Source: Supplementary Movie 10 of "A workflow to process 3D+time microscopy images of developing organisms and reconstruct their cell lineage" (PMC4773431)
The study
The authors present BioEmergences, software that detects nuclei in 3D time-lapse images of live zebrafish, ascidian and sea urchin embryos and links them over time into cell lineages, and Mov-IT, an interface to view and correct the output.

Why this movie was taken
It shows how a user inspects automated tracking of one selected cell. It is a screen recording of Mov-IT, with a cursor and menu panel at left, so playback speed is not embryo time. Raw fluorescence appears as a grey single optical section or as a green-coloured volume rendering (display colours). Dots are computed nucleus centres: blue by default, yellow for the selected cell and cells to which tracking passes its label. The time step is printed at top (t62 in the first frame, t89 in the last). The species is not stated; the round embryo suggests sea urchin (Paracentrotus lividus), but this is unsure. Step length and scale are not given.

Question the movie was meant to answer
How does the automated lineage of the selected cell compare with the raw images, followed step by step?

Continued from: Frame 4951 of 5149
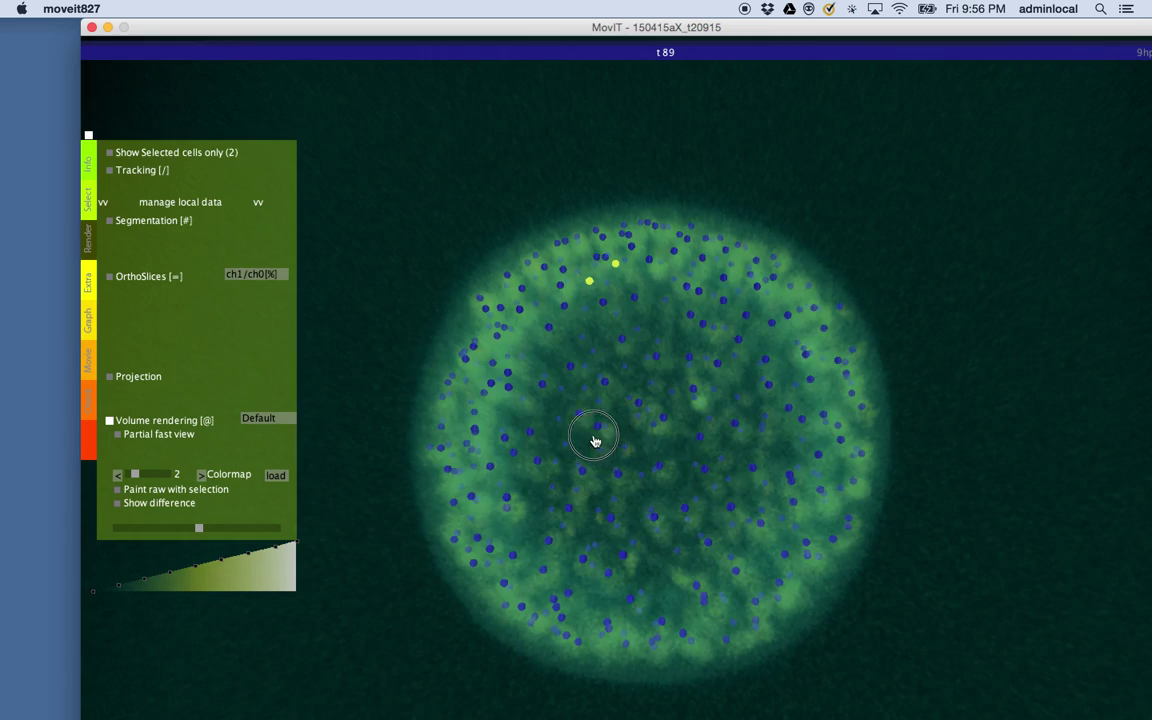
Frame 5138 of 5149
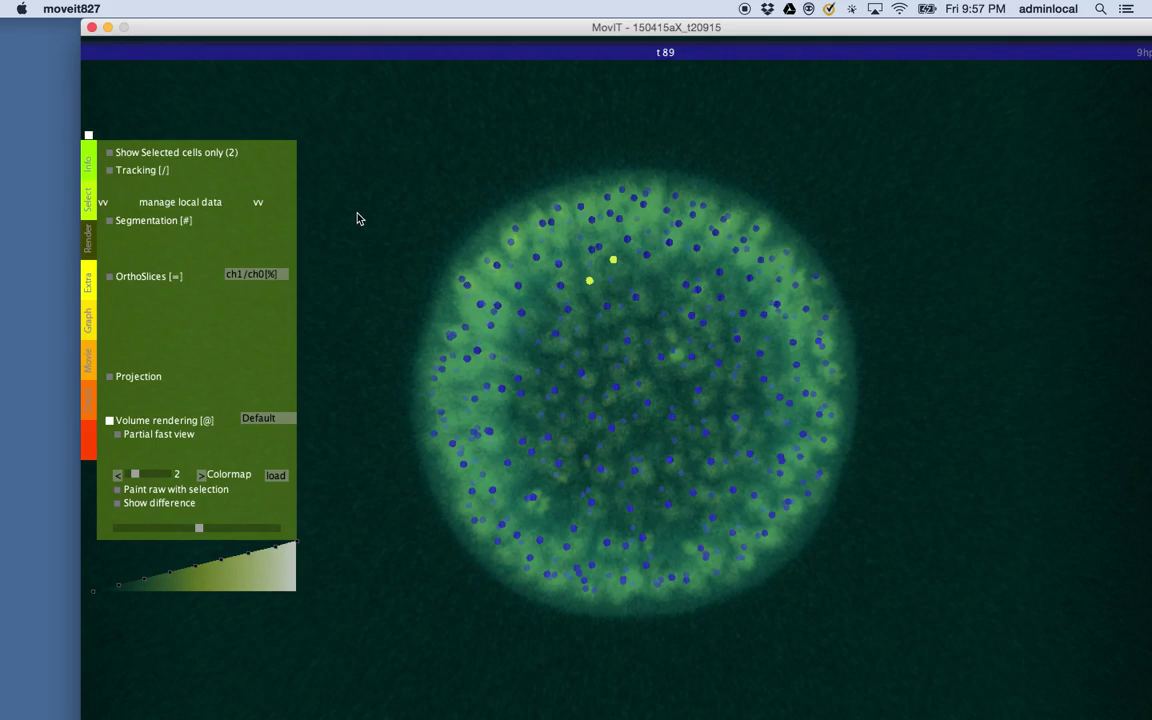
The embryo remains at t89 with its two selected daughters, and no cell moves or divides: the centres shift while the user turns the volume one way and another, then hold still once the drag ends. The outline shrinks again as the view returns almost to where it began, which confirms that its earlier enlargement was not growth.

Through these turns the daughters' spacing barely changes, and no computed centre lies directly between them. That again argues against a chance overlap in depth and fits sisters that stayed adjacent after dividing within the epithelium. Without visible cell borders, direct contact is still a guess.

The bright rim persists through every angle shown, while separate diffuse spots fill the weak middle, probably wall nuclei seen face-on around the blastocoel. The lineage therefore ends with one supported division and two tracked daughters. The rendering does not resolve their chromatin, but the sections at t89 showed one round nucleus under each label, so an unnoticed second division is unlikely.

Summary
This embryo, almost certainly a sea urchin blastula about 100 µm across, is a single-layered epithelium around a fluid-filled blastocoel. Its cells divide asynchronously with little or no overall growth. The nuclear fluorescence follows the cycle because chromatin is diffuse in interphase and compact in mitosis.

The founder cell is in interphase from t62 to t67. Its chromatin condenses at t68, is ragged at t69 (probably prometaphase), forms a metaphase plate at t70 and has separated into two sets by t71. The sets are 11 µm apart and still compact at t72. By t74–t76 both daughters have round, diffuse nuclei, and both are still single interphase nuclei at t89, 6–7 µm apart in the plane.

Other cells divide too: on one flank at t62–t66, near the founder at t71–t76, on the opposite side at t73–t78, and at several places from t85 to t89. Detected nuclei rise unevenly from 341 at t62 to 427 at t88. The fall to 371 at t89 is probably a detection failure, not cell loss.

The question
The movie answers this clearly for the founder's division. The automated lineage followed one unbranched line (frame 1200), but the raw nuclei show metaphase at t70 and two separating chromosome sets at t71 (frame 1860). Both sets were detected; only the link to one was missing. After the user added it (frame 2531), cells recorded as dividing at t70 rose from 15 to 16 (frame 2861), the tree forked at t71 (frame 3037), and both daughters carried the label on compact chromatin at t71 and t72 (frame 4247).

It also supports the tracks after t72, a little less firmly. Raw sections show round nuclei under both labels from t74 to t79 and again at t89 (frame 4764), but one daughter is faint at the depths shown between t81 and t88. One cell cannot give an overall error rate.

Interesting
1. The founder's chromosomes separate along the embryo surface, and its daughters stay close for 18 steps. Their in-plane spacing rises to 11 µm, falls to about 5 µm by t81, then settles near 7 µm. This suggests a spindle oriented within the epithelium and little mixing of sisters. I am fairly confident of their proximity, less so of spindle angle, which comes from one section. The study's membrane channel, plus a tubulin label, would test both across many divisions.

2. Several cells near the founder are in mitosis at t71–t76. This could be a local mitotic wave, shared ancestry or chance. Confidence is low: depths differ, and a cell on the opposite side divides at the same time. Mapping corrected mitosis times against position and lineage would separate these.

3. Nuclei increase only about 25% from t62 to t88, and neither daughter divides in the 18 steps to t89, roughly an hour if steps last 3.4 minutes as in a companion movie apparently of the same embryo. Cycles may be lengthening as cleavage slows. Confidence is low because detections and links are faulty and no complete cycle is seen. Complete curated lineages with S-phase labelling, such as PCNA, would show which phase lengthens.

